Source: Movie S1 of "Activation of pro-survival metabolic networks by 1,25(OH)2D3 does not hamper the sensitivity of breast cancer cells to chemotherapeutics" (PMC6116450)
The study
The authors treat human breast cancer cell lines with 1,25(OH)2D3, the active form of vitamin D3, and test what it does to energy metabolism, redox balance and related signalling.

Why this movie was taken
It is the vehicle control (DMSO, no vitamin D) of a pair of movies on mitochondrial superoxide in MCF-7 cells, a luminal, oestrogen receptor-positive line. Cells were kept in DMSO for 72 h, incubated with MitoTracker Green (15 min), then with MitoSOX Red (15 min), a dye that reports mitochondrial superoxide, and moved to dye-free medium without phenol red. They were imaged live in a 24-well plate on an IncuCyte ZOOM. Single panel: cells in grey, apparently transmitted light, with MitoSOX Red overlaid in red; no green channel is evident in the frames seen. The authors note that dead cells have enhanced autofluorescence. One image every 15 min, printed clock 0:00 to 5:00 (h:min). Scale bar 200 µm; field 0.85 x 0.63 mm.

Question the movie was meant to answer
In cells given only vehicle, how does the MitoSOX Red signal behave over the recording, and in which cells is it found?

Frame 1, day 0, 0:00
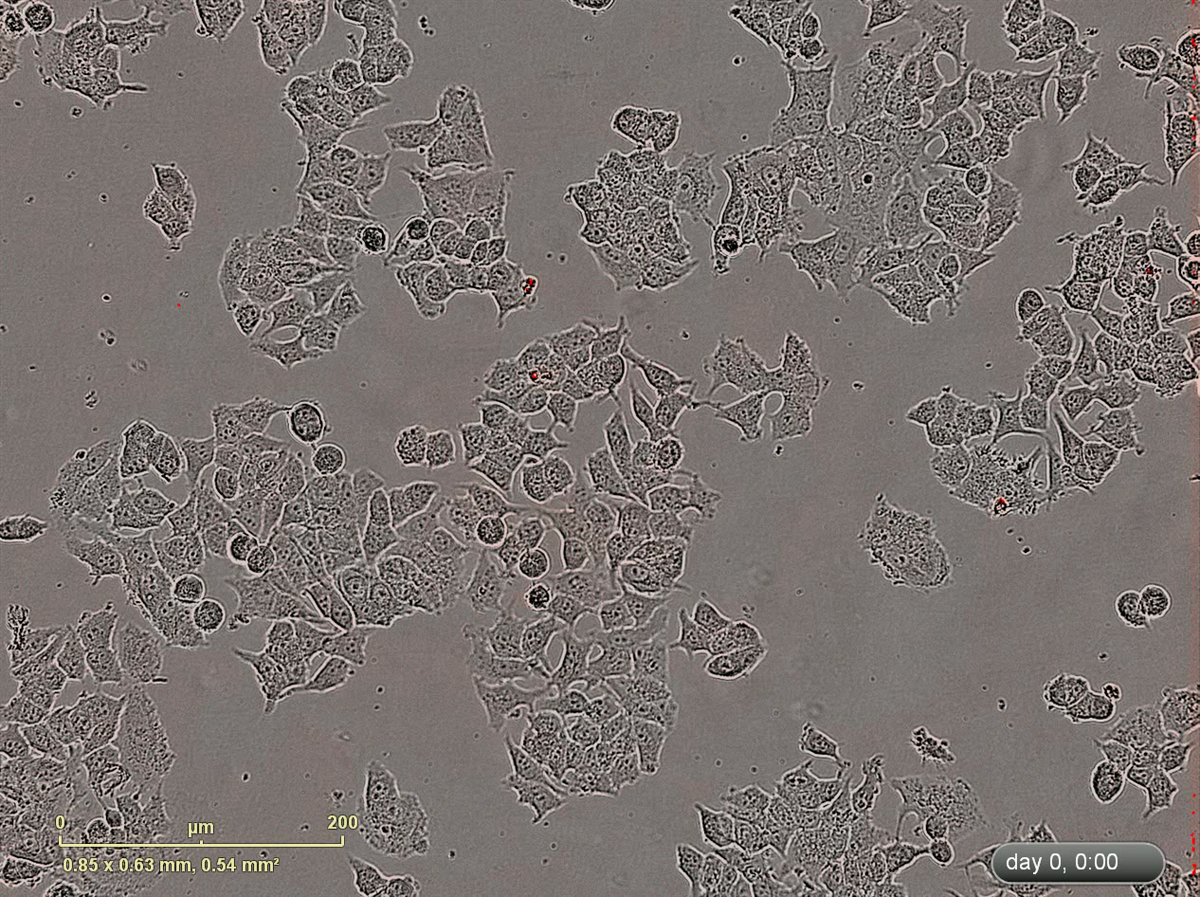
MCF-7 cells keep their epithelial habit here, growing as flat, cohesive islands whose polygonal members share tight borders, with bare plastic still left to colonise. In their mitochondria, respiration pumps protons and builds a membrane potential. A few electrons escape the chain, classically at complexes I and III, and reduce oxygen to superoxide, which SOD2 normally converts to hydrogen peroxide. MitoSOX is a cation drawn in by that potential; once oxidised it binds nucleic acid and fluoresces, so its signal depends on potential and dye loading as well as on superoxide. This vehicle control asks how much signal unstimulated cells develop over five hours, and in which cells.

At the start, the population looks largely healthy and shows little detectable superoxide. Most cells are spread, with visible nuclei and nucleoli, and lack MitoSOX signal above the display threshold, which does not mean they make none. The signal is confined to a few compact spots: in a shrunken-looking, clumped body at the tip of one island, inside a central island, and at the edge of a broad, granular patch of cells. The first is probably a dying cell or debris, where autofluorescence could contribute. Specks along the field's edge may be an imaging effect. Scattered round, refractile cells are mostly unlabelled; some are probably in mitosis, while darker, smaller ones may be dying.

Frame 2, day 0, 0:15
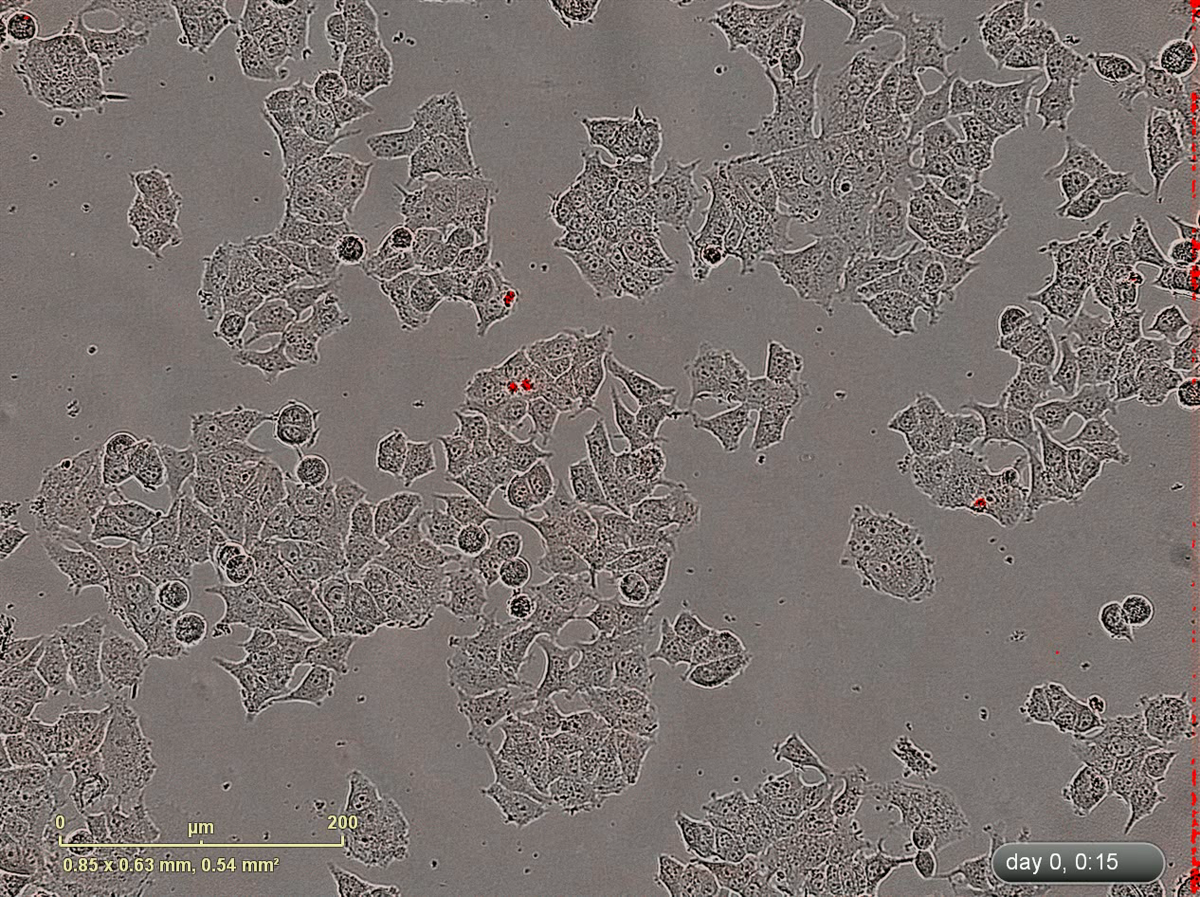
MitoSOX signal is strengthening where it was already present, while the spread epithelial population stays below threshold. The clumped body at the island tip is more strongly labelled, and the body at the edge of the granular patch keeps its signal. In the central island, a small refractile body beside the labelled one now shows signal too. These compact bodies are probably dying cells or their fragments. Continued dye oxidation could brighten them, as could dye leaving failing mitochondria and binding nuclear DNA, so the rise need not mean more superoxide. Constant autofluorescence alone would not explain it, although a small focus change could contribute.

Neighbouring cells remain flat and cohesive, and two small rounded clusters have flattened into angular, adherent cells. They may be re-spreading after division or after the medium change. Most round cells remain unlabelled, so rounding alone does not predict signal. The edge specks stayed at the frame margin while the cells shifted together, confirming an imaging effect.

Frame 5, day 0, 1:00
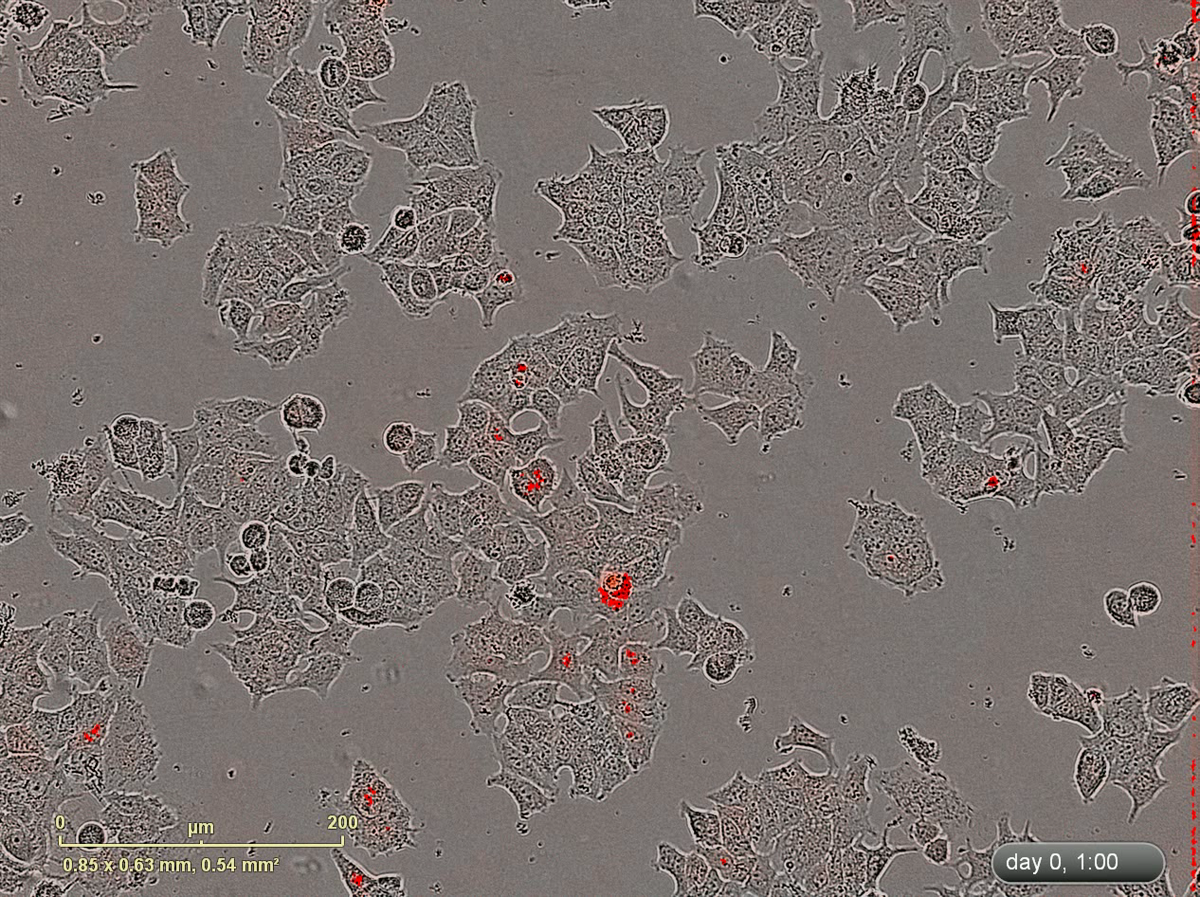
Spread cells within intact islands are now oxidising enough MitoSOX to be detected, so signal is no longer confined to compact bodies, as it was in my earlier notes. It builds gradually from about 0:30: two adjoining central-island cells, with a border and separate nuclei still visible at 0:45, go from a faint haze to several bright patches, and scattered cells down that island and in the lower islands follow. Many attached neighbours stay dark, so the rise is cell by cell, perhaps reflecting differences in superoxide, membrane potential or dye loading. Because oxidised product accumulates, brightening need not mean faster superoxide production; imaging light could add oxidative stress.

The strongest signal appears within the last 15 minutes, around a round cell in the central island that was almost unlabelled, probably as it or an adjoining cell becomes damaged. Elsewhere, unlabelled round cells break into small refractile bodies. One such set, seen at 0:30, has smoothed into the sheet by 0:45, so these are probably blebbing daughters just after division. A small dark body in the central island instead turns ragged by 0:45 and stays unlabelled. If it is dying, as seems likely, death alone does not guarantee MitoSOX signal.

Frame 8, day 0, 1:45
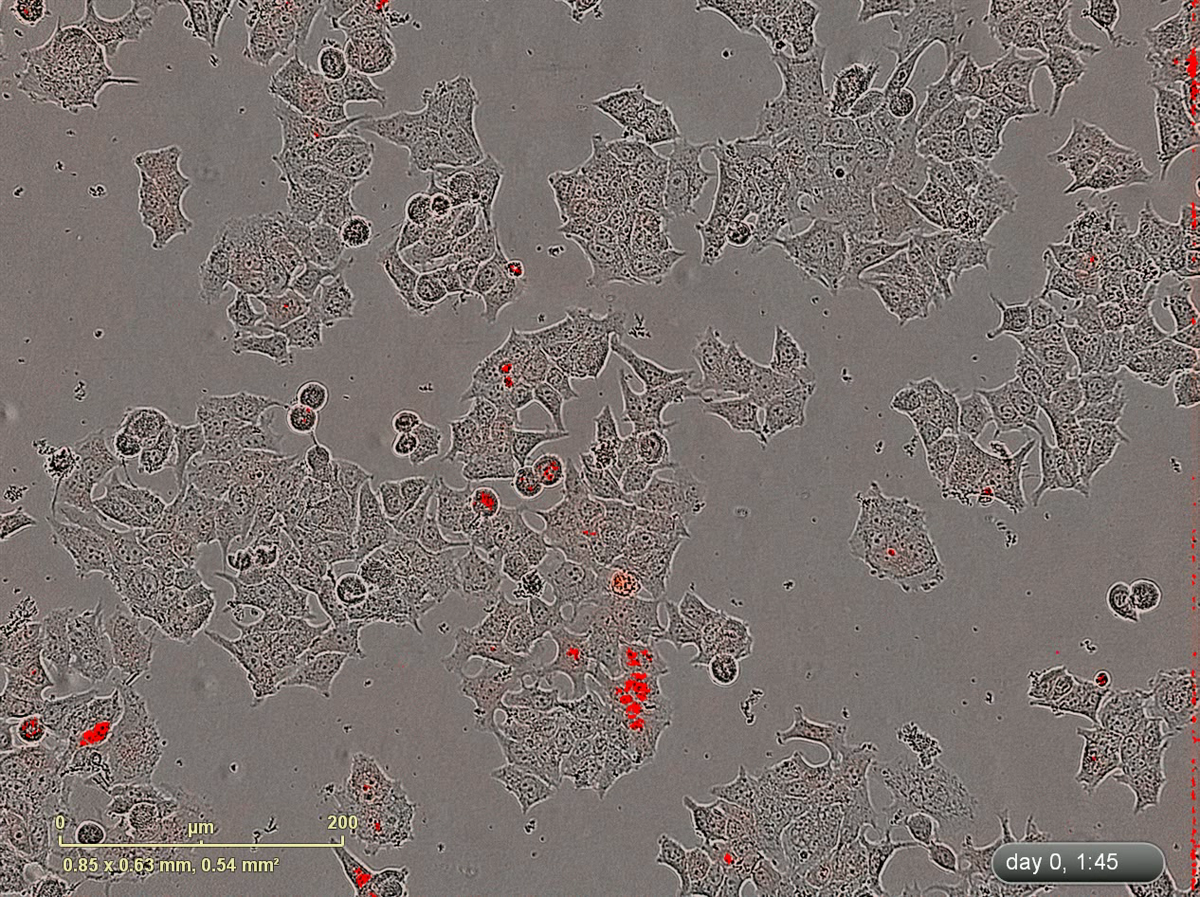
MitoSOX-labelled cells are rounding up, which may be entry into mitosis or early damage. The two adjoining labelled cells of the central island draw together into one oval by 1:15, cleft by 1:30, and by 1:45 are two touching spheres. This resembles cleavage, but a border and two nuclei separated them earlier, so they are more likely two neighbours rounding together than new daughters. Label is similar in both at 1:30, then much stronger in one. Unlabelled round cells do divide nearby. Another central-island cell rounds up in the last 15 minutes as its signal jumps. It is probably entering mitosis, and rounding may concentrate signal already inside it.

Attached cells along the outer flank of that island's lower half brighten steadily into merging patches, their labelled area growing about sevenfold, as does one in the lower-left island, while most neighbours stay dark. The brightest round cell instead fades to a ragged, hazy body, perhaps losing dye as its membranes fail. Because some spread cells also dim, signal does not only accumulate; dye loss or focus could lower it.

The refractile bodies seen at 1:00 have smoothed and rejoined the sheet, as expected of blebbing daughters re-spreading.

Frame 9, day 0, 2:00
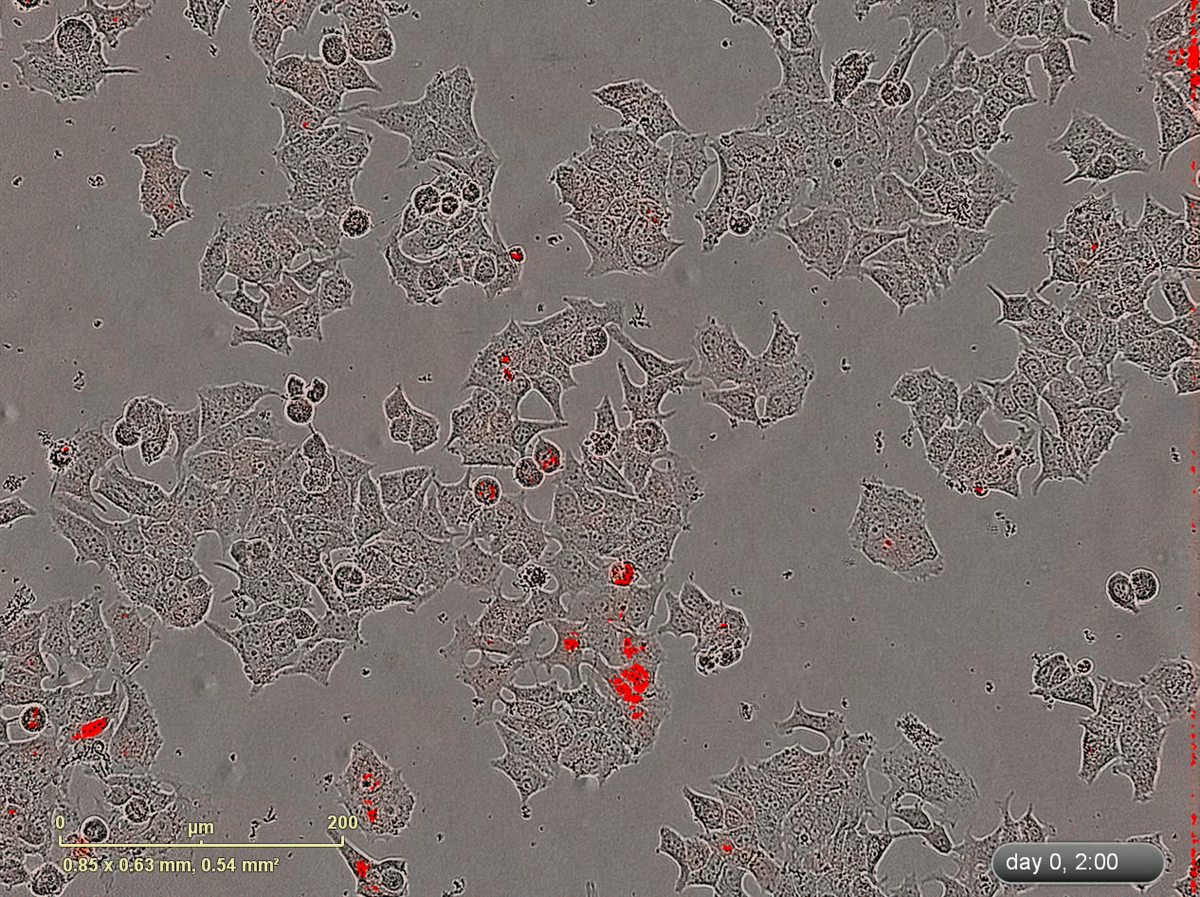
Proliferation continues in this vehicle culture, and division and MitoSOX signal still run largely independently. Beside the left arm of the central island, one of two round cells has cleaved into two small daughters without detectable label. Nearby, an unlabelled refractile pair has flattened into angular cells against its neighbour, as expected of daughters rebuilding adhesions after division. The two adjoining labelled cells stay rounded and keep their unequal signal.

The round cell whose signal jumped earlier remains spherical, but its label has broken from one central mass into scattered patches. That fits mitochondria dispersing in mitosis, though rotation or focus could do the same.

The ragged body I thought was losing dye through failing membranes is strongly labelled again on one side, so that reading of the fade now looks doubtful; changing shape or focus is as likely. Along the island's outer flank, labelled patches regroup around a nucleus with little net gain. Faint haze in more spread cells suggests slow, low-level dye oxidation, but is near the limit of detection.

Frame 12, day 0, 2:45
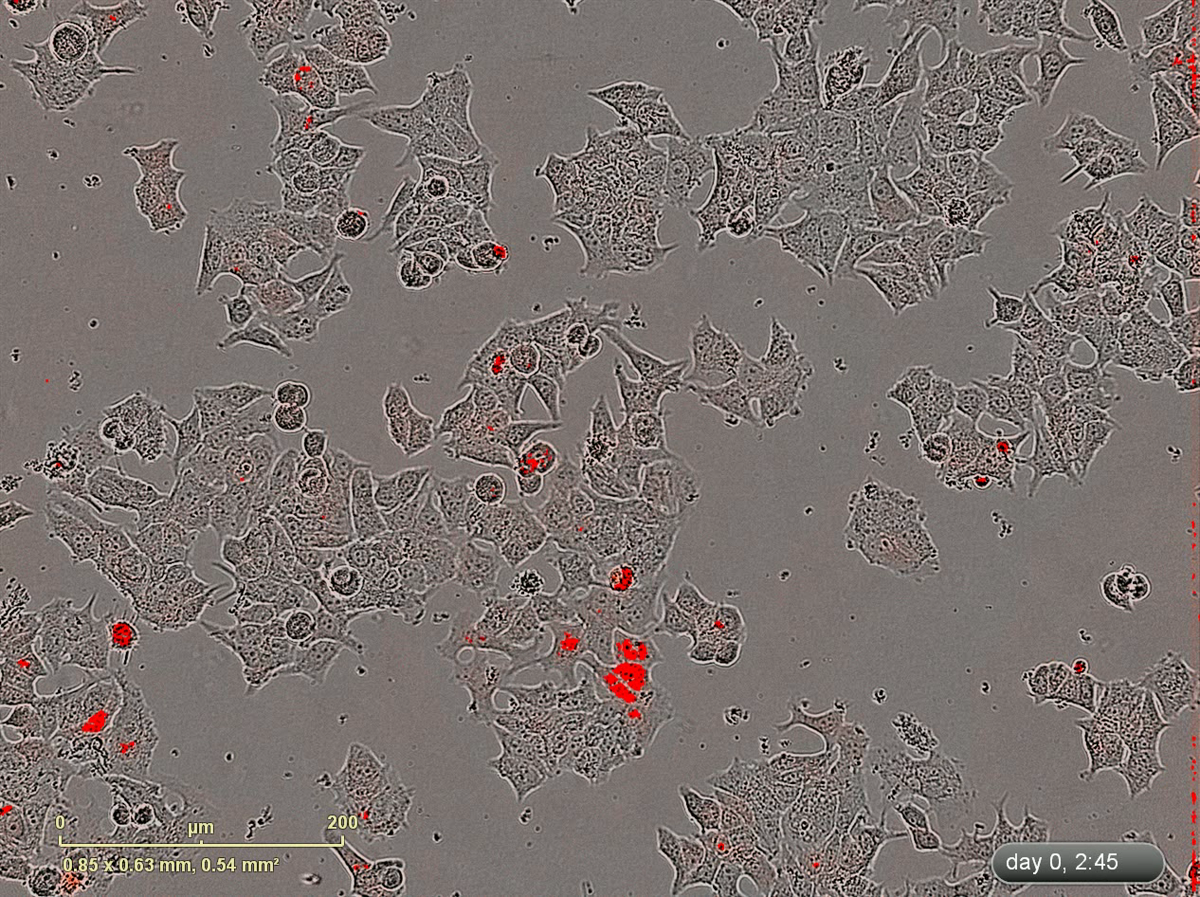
MitoSOX signal in these unstimulated cells rises in some and falls in others, while the total labelled area still grows by about 40%. Along the central island's outer flank, patches merge into broader bright areas, and a cell in an upper-left island gains label around its nucleus. Signal meanwhile fades in the round central cell I thought mitotic, which is still undivided, and in one spread cell of a small lower island. Mitochondrial dispersal could thin the signal below threshold in the first; dye loss or focus could lower either.

At the top of the lower-left island, a previously dim spread cell pulls in by 2:30, leaving fine retraction fibres, and is compact and strongly labelled by 2:45, through either death or mitotic rounding.

Division continues with and without label. The weakly labelled member of the adjoining central pair cleaves by 2:30 into two smaller blebbing bodies, one tucked against its bright, undivided partner. An unlabelled round cell in the central island's upper arm cleaves too, as does a round, isolated cell beyond the right-hand islands. Beside the left arm, the two new daughters press together into one bilobed body with a border inside it, so they look like one cell.

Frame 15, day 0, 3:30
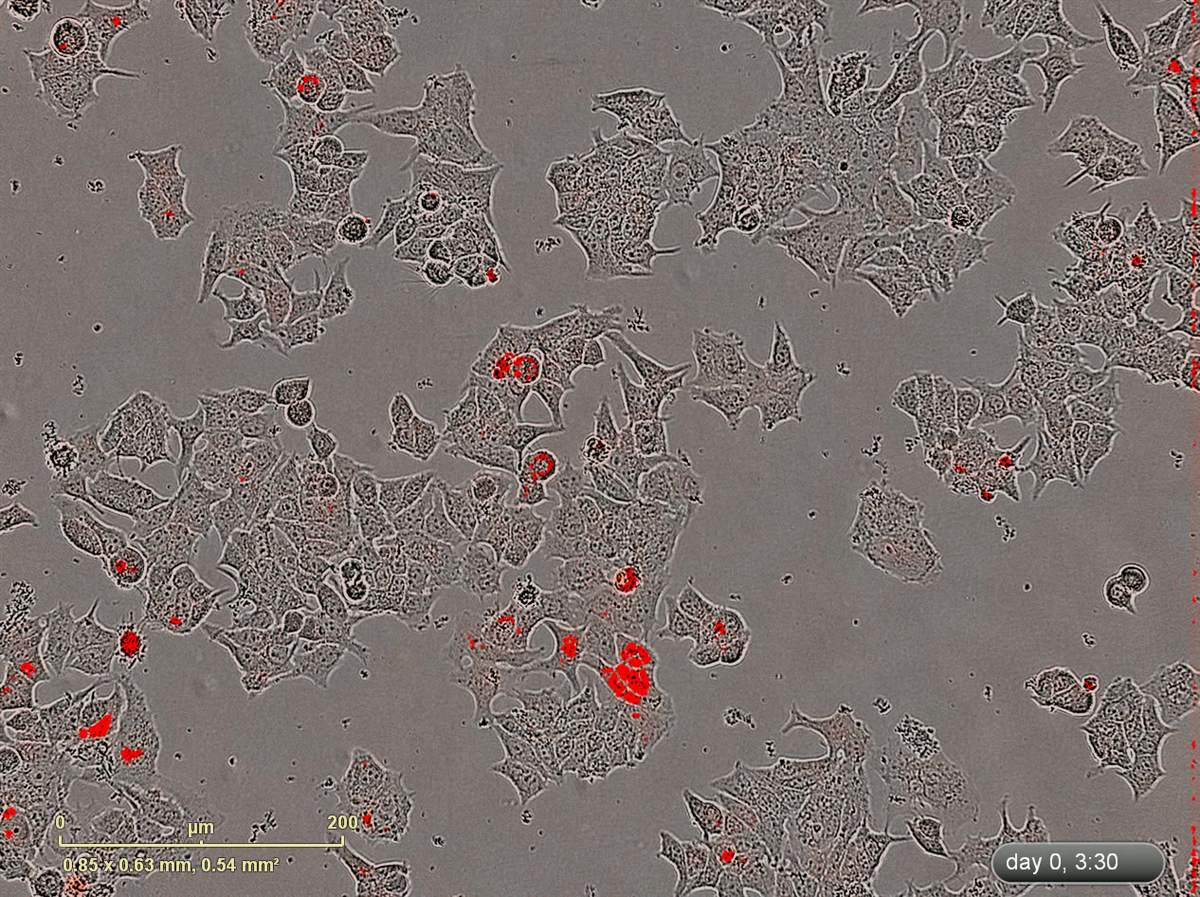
A MitoSOX-labelled cell completes division, so label does not by itself mark death. The round central cell whose signal jumped at 1:45, and which had since almost lost it, cleaves by 3:15 with a bright patch where the daughters meet; by 3:30 it has settled back toward the sheet without detectable signal. The weak member of the adjoining pair has also produced two daughters, now flattening, while its bright partner stays undivided. A round, unlabelled cell in the island's left part constricts by 3:15 and forms two dark daughters. The isolated cell that was lobed beside a tear-shaped neighbour is smooth again, as post-division blebbing subsides.

Signal still rises selectively. A cell near the lower left of the central island rounds up and becomes labelled by 3:15, while the flank cells hold a bright plateau, possibly display saturation. In the uppermost central island, a round cell gains patches at 3:00, largely loses them at 3:15 and regains them by 3:30. Its labelled spread neighbour and a rounded cell in an upper-left island dip at the same time, which points to focus or detection rather than superoxide or dye loss.

The compact labelled cell topping the lower-left island becomes ragged, making death likelier than mitosis, though unproven.

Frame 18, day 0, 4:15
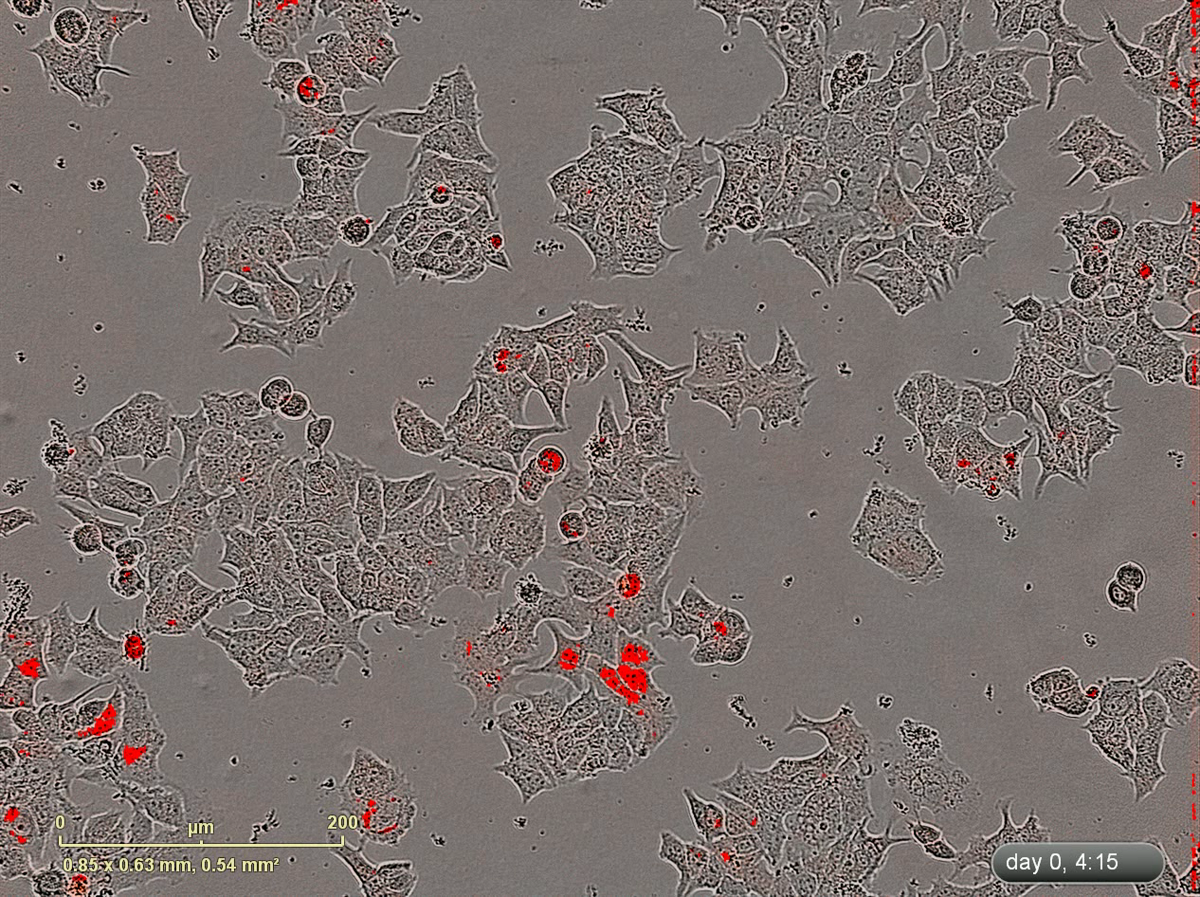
MitoSOX-labelled cells are still going through mitosis. The cell at the lower left of the central island that rounded up and became labelled by 3:15 is two small round daughters by 4:15, with label mostly in the lower one. In the uppermost central island, the round cell with fluctuating label divides by 4:00 into two labelled bodies, then gives way to angular cells with little label beside the still-labelled neighbour. Re-spreading may have flattened its mitochondria out of the dye-dense profile, but the neighbour's signal rises and falls in step with it, so focus probably explains much of the change.

Conversely, a spread, nearly dark cell on that island's right side rounds up by 4:00, probably entering mitosis, and patches appear within it. Gathering existing oxidised dye could explain this without a burst of superoxide.

Unlabelled daughters in the island's left part rejoin the sheet by 3:45. One flank cell turns from solid label to a diffuse haze at 4:00 and is solid again by 4:15 without changing shape, too reversible for dye loss. Most spread cells remain dark, but separate labelled patches become about 40% more numerous over these 45 minutes, so detectable oxidation is reaching more cells.

